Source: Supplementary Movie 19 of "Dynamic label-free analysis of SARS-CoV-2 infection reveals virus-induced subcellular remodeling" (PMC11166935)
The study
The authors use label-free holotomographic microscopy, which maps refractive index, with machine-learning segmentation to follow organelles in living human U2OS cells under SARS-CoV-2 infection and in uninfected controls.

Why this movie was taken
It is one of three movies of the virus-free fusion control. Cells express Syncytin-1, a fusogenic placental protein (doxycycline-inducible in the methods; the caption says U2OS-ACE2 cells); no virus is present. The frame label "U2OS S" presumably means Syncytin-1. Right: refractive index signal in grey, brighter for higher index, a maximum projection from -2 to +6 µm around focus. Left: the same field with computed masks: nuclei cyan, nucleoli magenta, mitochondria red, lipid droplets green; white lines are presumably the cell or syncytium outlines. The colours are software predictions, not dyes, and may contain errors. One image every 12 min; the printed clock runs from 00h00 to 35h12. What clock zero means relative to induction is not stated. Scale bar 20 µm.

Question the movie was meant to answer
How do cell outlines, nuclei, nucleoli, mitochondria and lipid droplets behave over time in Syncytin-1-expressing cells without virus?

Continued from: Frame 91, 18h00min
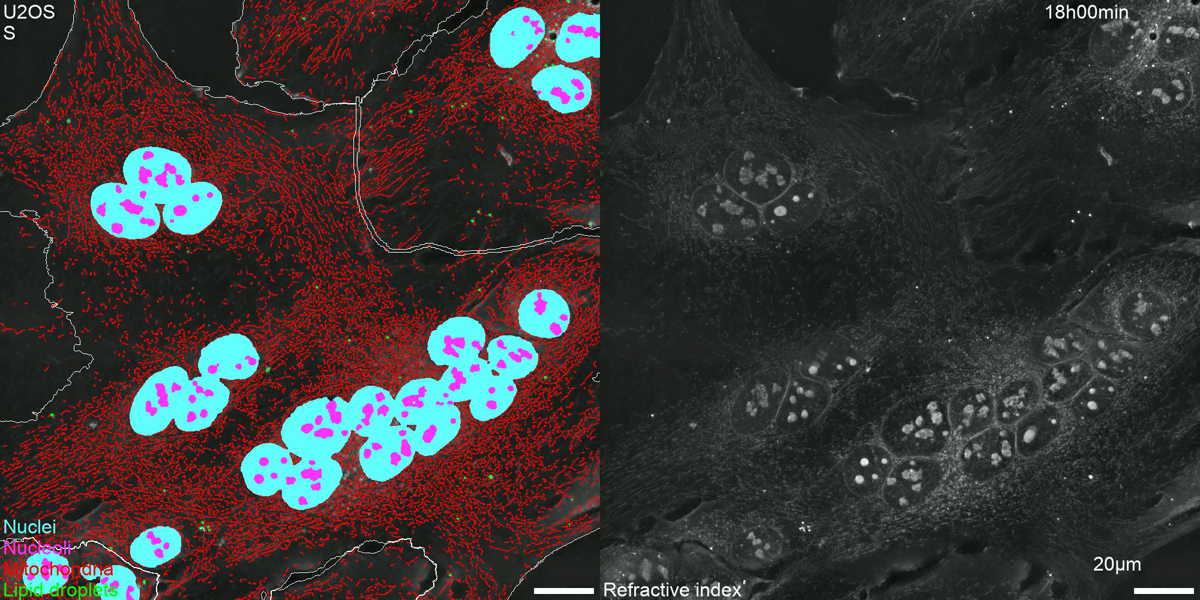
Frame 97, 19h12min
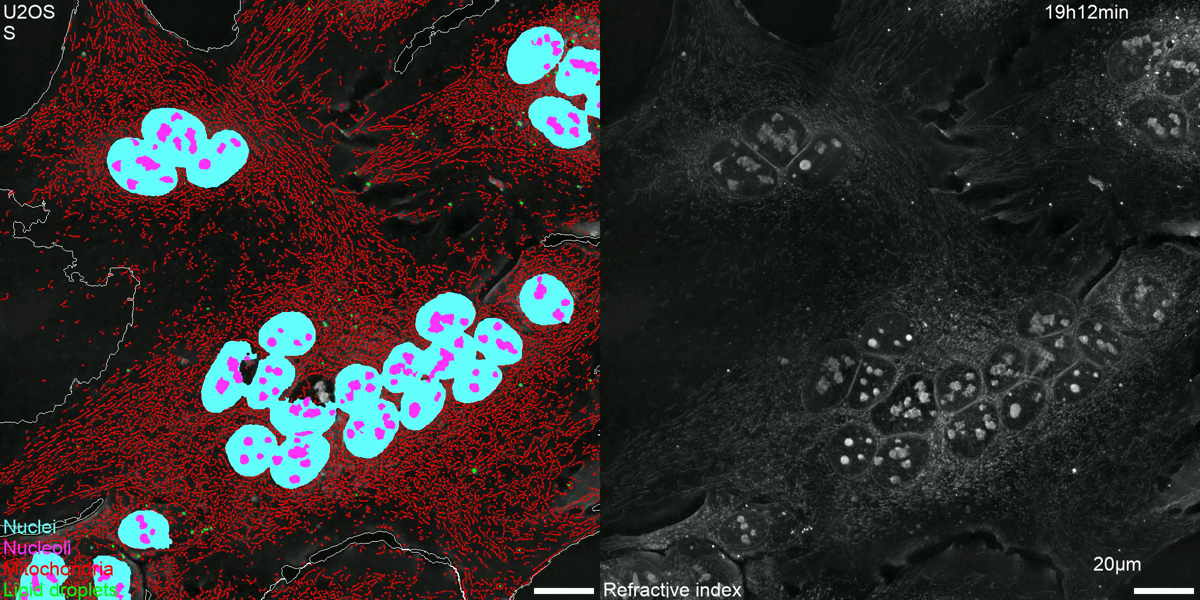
The lower nuclear trio now docks with the long row, completing the journey begun earlier. Its nuclei move a further 15-20 µm and touch the row by about 19h12, making a cluster of some fourteen, while the row's near end slips back only slightly. At its far end, the extra nucleus lies in a cell set off by widening clefts. The trio spreads out as it arrives, so the nuclei can still shift individually. Gaps in the nuclear mask are not envelope breakdown: the refractive index still shows intact rims and compact nucleoli.

The upper trio stops approaching the row and from about 18h36 drifts roughly 10 µm the other way, toward the upper edge. A single inward flow therefore cannot explain all the movement; probably separate microtubule or cortical pulls compete.

The border with the upper-right syncytium is undrawn from 18h48, and aligned mitochondria cross the former boundary near the top. Farther down, however, dark clefts open and widen, probably under tension, so any bridge is at most partial, and fusion is unproven.

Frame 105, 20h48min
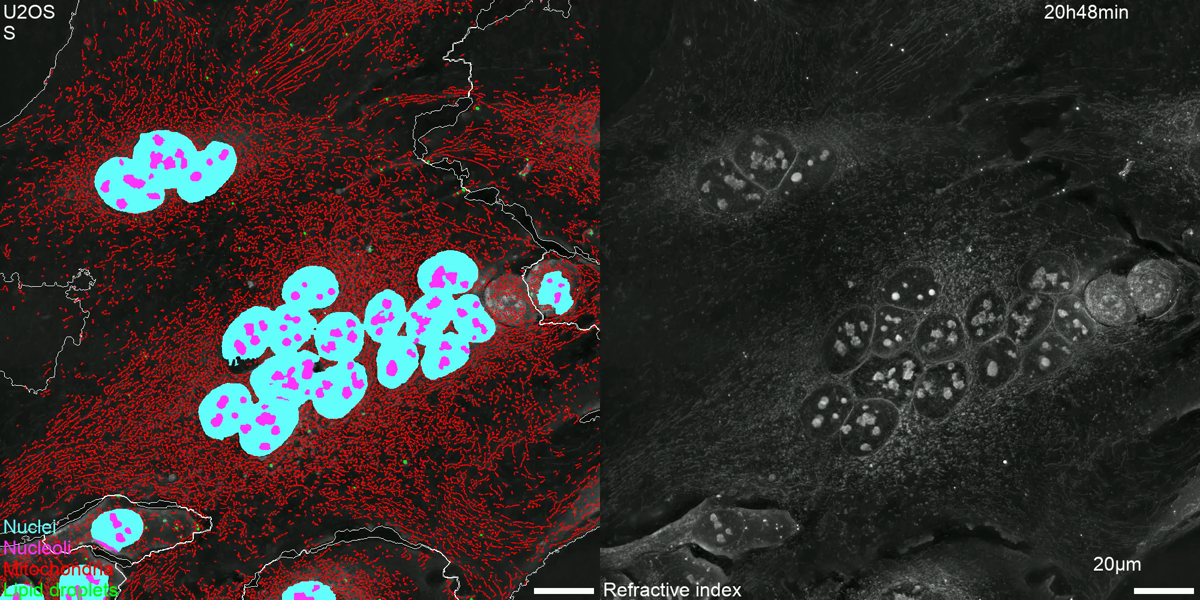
One cell beside the nuclear row divides, showing that it had kept its own membrane and cytoplasm. It is the end cell already set off by a thin cleft. It rounds up from 19h24, is a dense ball by 20h00, shows two parallel chromosome bands (anaphase) at 20h12 and is a pair by 20h24-20h36. The adjacent row nuclei, including the vacuole-marked one that was uppermost at 13h00, keep their rims and compact nucleoli throughout. In classic fusion experiments, mitotic cytoplasm drives interphase nuclei into premature condensation, so the absence of that here also argues against mixing. Contact alone evidently does not ensure fusion; these cells may carry too little Syncytin-1 or receptor.

At the lower left, the recently divided cell lies elongated behind clear clefts, so it too has stayed separate.

The upper-right syncytium withdraws, its nuclei leaving the field, while clefts persist and its border comes and goes, so a lasting bridge gains no support.

The row packs into a broader cluster. Aligned mitochondria above it become short and scattered, perhaps as tension eases or microtubules reorient.

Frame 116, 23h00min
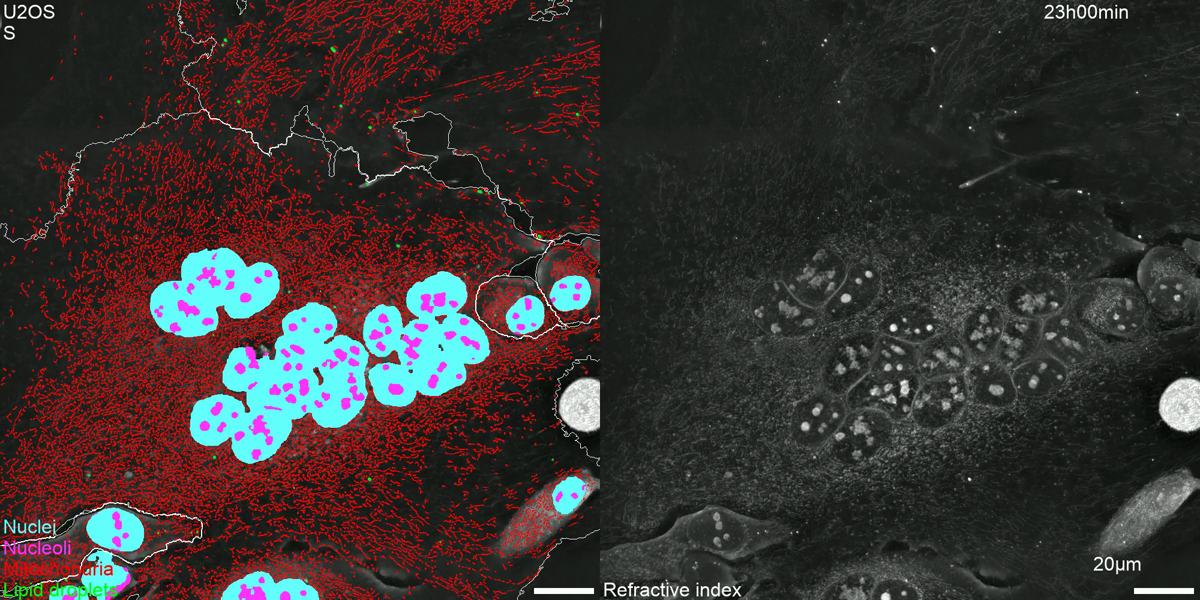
The upper nuclear trio reverses its outward drift and is drawn back toward the main cluster. It travels about 15 µm from 20h48 to 22h12, then roughly 30 µm in the next 48 minutes, stopping just short of the cluster, which shifts only slightly. As the trio speeds up, mitochondria fill the gap ahead of it and thin out behind, where the syncytium's drawn border comes inward from 22h36. This shared movement favours cortical contraction carrying the cytoplasm, perhaps after adhesions at the far edge released, though dynein could add traction. Whether that edge retracted or only became very thin is unclear.

The border with the upper-right cells vanishes and returns while clefts persist, so fusion there remains unsupported. The new daughters keep their borders and have compact nucleoli again, so they completed division without joining. At the right edge, a dense round cell gives way to a spindle-shaped one, possibly respreading, with another round body nearby; a division is not shown.

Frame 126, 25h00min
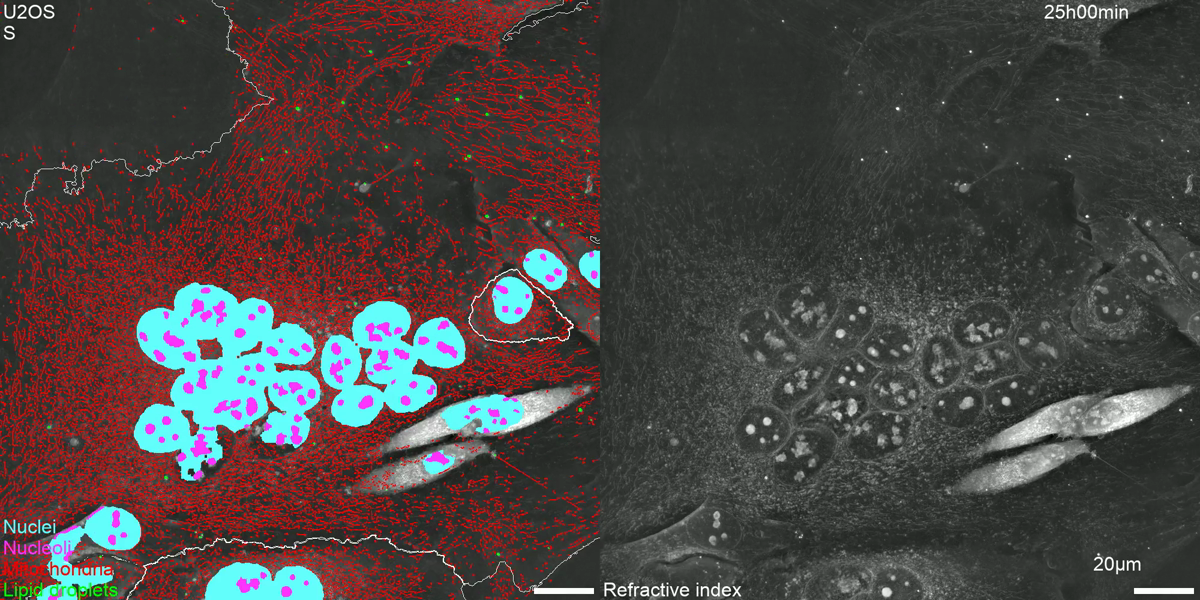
The last nuclear trio docks, but this time the cluster comes to it. Most of the other nuclei shift about 15-20 µm sideways, fastest between 23h36 and 24h00, while the trio moves only about 10 µm. Contact is made by 24h00, gathering roughly 17 nuclei with compact nucleoli. Earlier, the trio did most of the travelling, so the cluster is no fixed anchor. Probably nuclei and their microtubule arrays pull on each other and recentre as cortical forces change.

Mitochondria also withdraw from the upper-left margin, enlarging the organelle-poor zone. Beside it, long aligned mitochondria cross the former upper boundary, whose left part stays undrawn from 24h00. A bridge is possible, but the right part flickers and a cleft remains.

At the right edge, the round cell becomes two elongating bodies, probably daughters. With the spindle-shaped cell, they advance over or under the syncytium. They stay dense and sharply edged, so close apposition has not fused them.

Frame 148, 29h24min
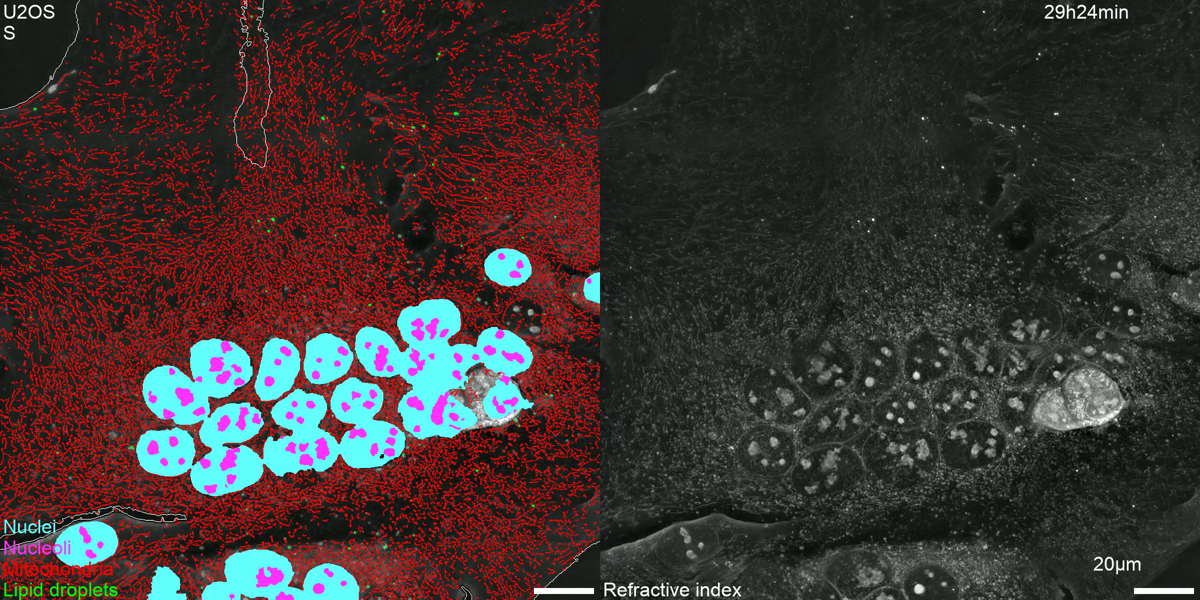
The gathered nuclei now spread into an ordered array rather than packing tighter. The cluster stays clumped until about 26h24, opens by 27h12, forms three rough rows by 28h00 and then changes little. Roughly 17 nuclei keep their rims and compact nucleoli, and mitochondria lie between many of them. In muscle fibres, kinesin on microtubules helps space nuclei; something similar may act here, or the syncytium may simply be flattening overlapping nuclei.

Around the nuclei, mitochondria shorten and small dense puncta become more common, rising roughly threefold in density from about 0.7 to 2 per 100 µm² between 25h00 and 29h24. Rounded mitochondria or other dense vesicles would look alike without labels.

Mitochondria also refill most of the organelle-poor upper-left zone, in fits and starts, which favours thin cytoplasm over lasting retraction there. At the upper right, the border stays undrawn and the clefts shrink to isolated holes; since this outline has often flickered, fusion there remains unproven.

The two dense spindle-shaped cells withdraw their ends and compact against the cluster by 29h24. They remain sharply bounded, so still unfused; rounding for division and detachment or death are all possible.

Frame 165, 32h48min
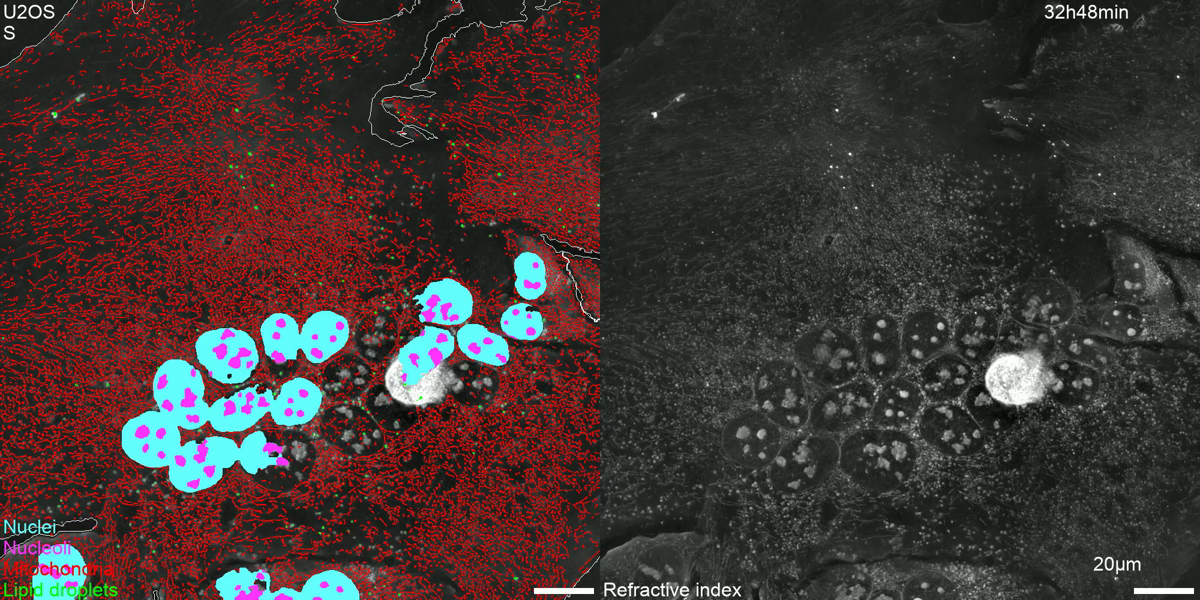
The syncytium's cytoplasm now turns granular while its nuclear array largely holds. Dense puncta around the nuclei roughly double in density from 29h24 to 32h24 and many threadlike mitochondria give way to short or round bodies, although the nuclei stay sharply resolved, so a focus change is unlikely. Mitochondrial fragmentation is likely; lysosomes or other vesicles could contribute. Predicted lipid droplets also become about twice as numerous but stay tiny, so some may be dense granules misread by the software.

The two dense bodies condense into one ball by about 31h12, sliding some 20 µm across nuclei that barely move, so they probably lie on top of the syncytium. Whether they merged, stacked or one detached is unclear. The ball stays mottled and very dense to 32h48 without a visible division, whereas earlier cells divided soon after rounding. Death or detachment is therefore more likely than normal mitosis, though mitotic arrest could look similar.

The syncytial nuclei remain spaced, with intact rims and compact nucleoli; their loss from the mask is a segmentation failure.

At the upper right, an organelle-poor strip widens from about 31h36 and a border returns near the top by 32h48: either thin cytoplasm is emptying or separate cells are parting. The two cells just beside the array stay sharply edged, one nucleus each.

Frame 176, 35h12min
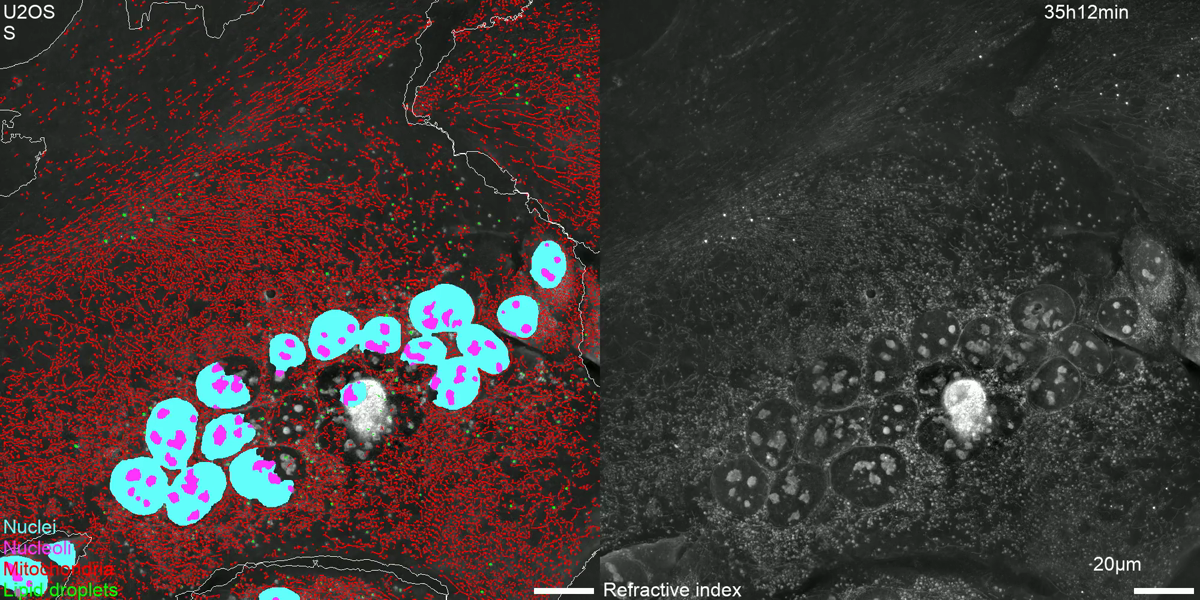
The syncytium ends the movie still in one piece, but its nuclear array bends into an arc and its cytoplasm stays granular. The left-hand nuclei move about 15 µm away from the upper edge, mostly after 34h12, while the right-hand ones barely shift. Above them, mitochondria thin out and the remaining ones become long and aligned in an oblique band, probably along microtubules reoriented by renewed tension.

The dense ball slides another 20 µm across the nuclei, confirming that it lies on top. It shrinks and sheds granular fragments without dividing, which makes death more likely, though the type is unknown.

At the upper right, the border now persists in most frames beside a widening organelle-poor strip, so fusion there probably never occurred. The cells below also part behind clear borders, so fusion stayed incomplete.

Pooling roughly 17 nuclei has left compact nucleoli and intact nuclear rims. The mitochondria around them are less well preserved: many look short or punctate among dense granules. Predicted lipid droplets remain tiny but are about twice as numerous as at 29h24. Whether this is late stress, ageing of the culture or a consequence of fusion cannot be told from one field.

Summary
Syncytin-1 fuses touching cells, from other work by binding ASCT2 on a neighbour (PMC11536146) and refolding to merge their membranes. Until about 09h36 the cells mainly moved and divided as individuals despite long shared borders, so active fusogen was probably still limiting. A possible first fusion came at 09h36-10h24, when one nucleus moved about 25 µm toward its neighbours, and more probable ones followed between 10h48 and 12h48. The recording then probably skips a few hours before 13h00, because all three Syncytin-1 fields jump at that image; later times are clock readings, and the speed of the main merger is unknown. The syncytium then drew its nuclei together: eleven packed into a row by about 15h36 beside one unfused nucleus, one trio docked at 19h12, and contact with the last, at 24h00, made roughly 17. The nuclei touched without merging, spread into rough rows by 28h00 and bent into an arc by 35h12. Dynein on microtubules and cortical contraction probably share this work, but neither was measured. Mitochondria often moved with the nuclei, aligning along apparent tension and thinning out behind. Some adjoining cells stayed separate, and one divided beside the row at 20h00-20h36.

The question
The movie answers this partly. Cell outlines merge into one large syncytium (12h12-14h48), but the upper-right boundary flickers and returns by 35h12, so that neighbour probably never fused. Nuclei gather and later spread while keeping their rims (17h00, 23h00, 35h12); gaps in their mask are segmentation failures. Nucleoli stay compact. Mitochondria are threadlike at 00h00 and redistribute repeatedly; from about 27h00 many near the nuclei become short or punctate, and dense puncta there rise from about 0.7 to 4 per 100 µm² between 25h00 and 32h24. Two other Syncytin-1 fields show a much weaker rise, so this is not a regular result of fusion. Predicted lipid droplets stay tiny, but about double after 30h00, to over 110 in the field. A late rise also occurs in the other two fields and in one uninfected control, so time in culture could explain it. One field cannot separate Syncytin-1 effects from such ageing.

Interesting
First, no mitosis is visible in the main syncytium for over 20 hours after fusion, although several cells in the field had divided by 10h24. This could mean cell-cycle arrest; a senescence-like state is reported in syncytia made by another fusogen, SARS-CoV-2 spike (PMC11326701). Confidence is moderate, because the observation is short relative to a cell cycle. FUCCI reporters, EdU and p21 staining would test it.

Second, nuclei sharing cytoplasm differ in nucleolar form: some hold small round nucleoli beside neighbours with large, lobed ones (17h00, 35h12). Nucleolar state may be set by each nucleus, perhaps by its cell-cycle stage or ribosomal DNA activity. The difference is clear, its cause uncertain. Tracking nuclei with 5-ethynyluridine and DNA-content measurement would help.

Third, the upper trio drifts outward, reverses, then is met by a moving cluster (18h36-24h00). This argues against a fixed anchor and suggests competing forces. Confidence in the movement is high, in the mechanism low. Labelled centrosomes and microtubules, with acute dynein or myosin inhibition, would separate them.

